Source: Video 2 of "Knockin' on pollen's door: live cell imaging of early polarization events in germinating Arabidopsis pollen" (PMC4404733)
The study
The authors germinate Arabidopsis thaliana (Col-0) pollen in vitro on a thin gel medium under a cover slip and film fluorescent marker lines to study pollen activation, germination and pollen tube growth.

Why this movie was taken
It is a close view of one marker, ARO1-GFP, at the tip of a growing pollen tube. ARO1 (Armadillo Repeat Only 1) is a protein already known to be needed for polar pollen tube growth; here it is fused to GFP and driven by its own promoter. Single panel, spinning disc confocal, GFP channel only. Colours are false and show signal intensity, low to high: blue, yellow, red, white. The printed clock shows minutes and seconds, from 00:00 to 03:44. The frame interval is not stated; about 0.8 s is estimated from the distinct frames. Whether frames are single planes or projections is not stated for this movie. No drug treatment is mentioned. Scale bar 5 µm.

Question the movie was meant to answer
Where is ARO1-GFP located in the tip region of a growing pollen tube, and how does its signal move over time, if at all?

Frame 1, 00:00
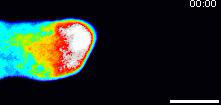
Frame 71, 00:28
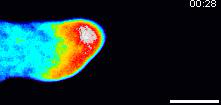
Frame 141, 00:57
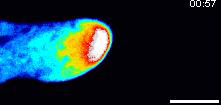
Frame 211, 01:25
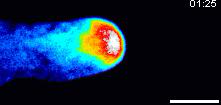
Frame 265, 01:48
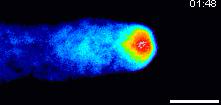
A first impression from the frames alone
The tube narrows while accelerating, leaving a swelling that records the slow phase. Seen: the tube is about 6 µm wide in the slow phase, just under 5 µm by 01:48 and about 4.3 µm by 02:13. The older swollen segment keeps nearly the same edges through about 02:32, which argues against a global focus shift causing all the narrowing. One flank already has an indentation behind this swelling at the start, and the dome widens slightly again as growth slows, so the outline hints at repeated width changes. Inference: treating the tube as a cylinder, the two-fold loss of cross-section is smaller than the speed rise, so volume and surface added per minute still increased. The surge would then need more water uptake and secretion as well as a smaller yielding area. The new tip could still be tilting out of the plane.

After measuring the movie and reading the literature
Surging pollen tube tapers by a third
In the one pollen tube filmed, growth sped up about five-fold and the newly made tube tapered from about 6 to 4 µm while the older stretch just behind kept its width, but the taper follows position along the tube far better than it follows speed.

What could not be tested comes first. The movie shows one tube and one change of pace, with no z-stack and no wall or polarity marker. Whether speed sets width therefore stays open, and the one test available came out mostly against close coupling.

The observation holds. The tube creeps at about 1.7 µm/min, nearly pauses around one minute, surges to 8.9 µm/min at 01:36 and eases to 5-6 µm/min. Slow-phase tube is about 6 µm wide; new tube is 4.7 µm near 01:48 and about 4.2 µm after 02:10. Just behind the neck, the older wall stays 5.6-5.9 µm from 01:22 to 02:35 while tube 6.5 µm ahead is about 4 µm, at every cut-off tried. Fading does make the rear shank look thinner, so those edges are not evidence. Fading or a global focus shift cannot explain the neck; a step out of the focal plane still could.

The reading that the outline records the slow phase is weaker. Final width declines almost steadily along the tube from 5.9 to 3.95 µm. It follows position (rank correlation -0.95 to -0.98) much better than speed (-0.60 to -0.17), and narrowing continues past the speed peak. The swelling's crest and the dent behind it were already there in frame 1. The slow dome was also pointing obliquely, so turning contributes. The final re-widening is only one to three pixels.

If the tube is round, volume gain rises three- to four-fold at the peak, and projected area gain about four-fold. More water must then enter. The late volume values are unstable, and extra secretion and a smaller yielding area were not observed.

Of four other movies, none can test a seconds-scale link. One, Video 5, shows lasting wide and narrow stretches, but its clearest step coincides with a change in optical contrast. Figure 3A also shows an uneven tube.

The source paper comes close. Figure S4's length-to-area ratio implies a wide stalled phase, about 6.9 µm, then about 5.5 µm in fast growth at germination (my conversion). Figure S5 shows second lags followed by renewed growth in elongating tubes. Neither follows local width through a surge. Tobacco apices have been measured in both directions, and reduced exocytosis widens Arabidopsis tubes.

This is most likely a real taper in one tube: a finer-grained example of a known kind, with its cause untested. The useful follow-up is three-dimensional imaging of several tubes through repeated speed changes.

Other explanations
1. Tube stepping or tilting out of the focal plane, about 20%. For: optical section not stated, signal fades strongly, edges near the tip slightly softer later (0.4-0.6 v about 0.4 µm). Against: reaching 4 µm from a 5.7 µm tube needs about 2 µm offset in 6.5 µm, and a steady tilt should cut width slowly first and then ever faster until the section vanishes; instead the fall is near linear and levels off (inference). A step followed by level growth is not excluded.
2. Fading or threshold loss as whole cause, about 5%. It does falsely narrow the rear shank, but x=90 is stable and the neck is brighter.
3. Taper along the tube unrelated to speed, for example recovery from turning or from the earlier bulge. Strengthened by; it is as good a reading as speed control.
4. Altered surroundings (gel, cover slip) freeing and narrowing the tube together. Not separable; Video5's contrast step makes it plausible.

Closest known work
Nearest: PMC4404733, the source (passages, Figures 2-3 and S1-S6 opened). Same: slow, wide phase followed by faster, narrower growth, and second lags in elongating tubes. Different: minutes, area not local width, mainly germination.
PMC4107278 (passages): tobacco, axial and transverse oscillation of the apex measured together; transverse changes at the resolution limit.
PMC5698331 (passages): Arabidopsis, less exocytosis gives wider tubes (8.4 v 6.0 µm); between genotypes, not in time.
PMC6092427 (passages): lily slow and fast phases with contours; width not reported in the passages seen.
PMC5853864 (passages): Arabidopsis growth oscillations, diameter about 5 µm, balloon shape at arrest.
PMC4127481 (passages): cites osmotic changes of radius and models volume growth.
PMC3833986, PMC3489839: abstracts only. Rojas et al. 2011 is a recalled lead, not opened.
Left as new: only a seconds-scale width trace through one surge in one elongating Arabidopsis tube.

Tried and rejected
Fixed intensity threshold: fails late through dimming. Width as a mirror of speed: weak, -0.17 to -0.60, beaten by simple position. A lag between width and speed, claimed in my first version, is withdrawn: its sign and size depend on where width is assumed to be set. Steady tilt: disfavoured by geometry. Regular width oscillation: one dent, one crest and one neck are too few. Video5 correlation: usable width only over x about 454-560 and tracking fails after frame 78.

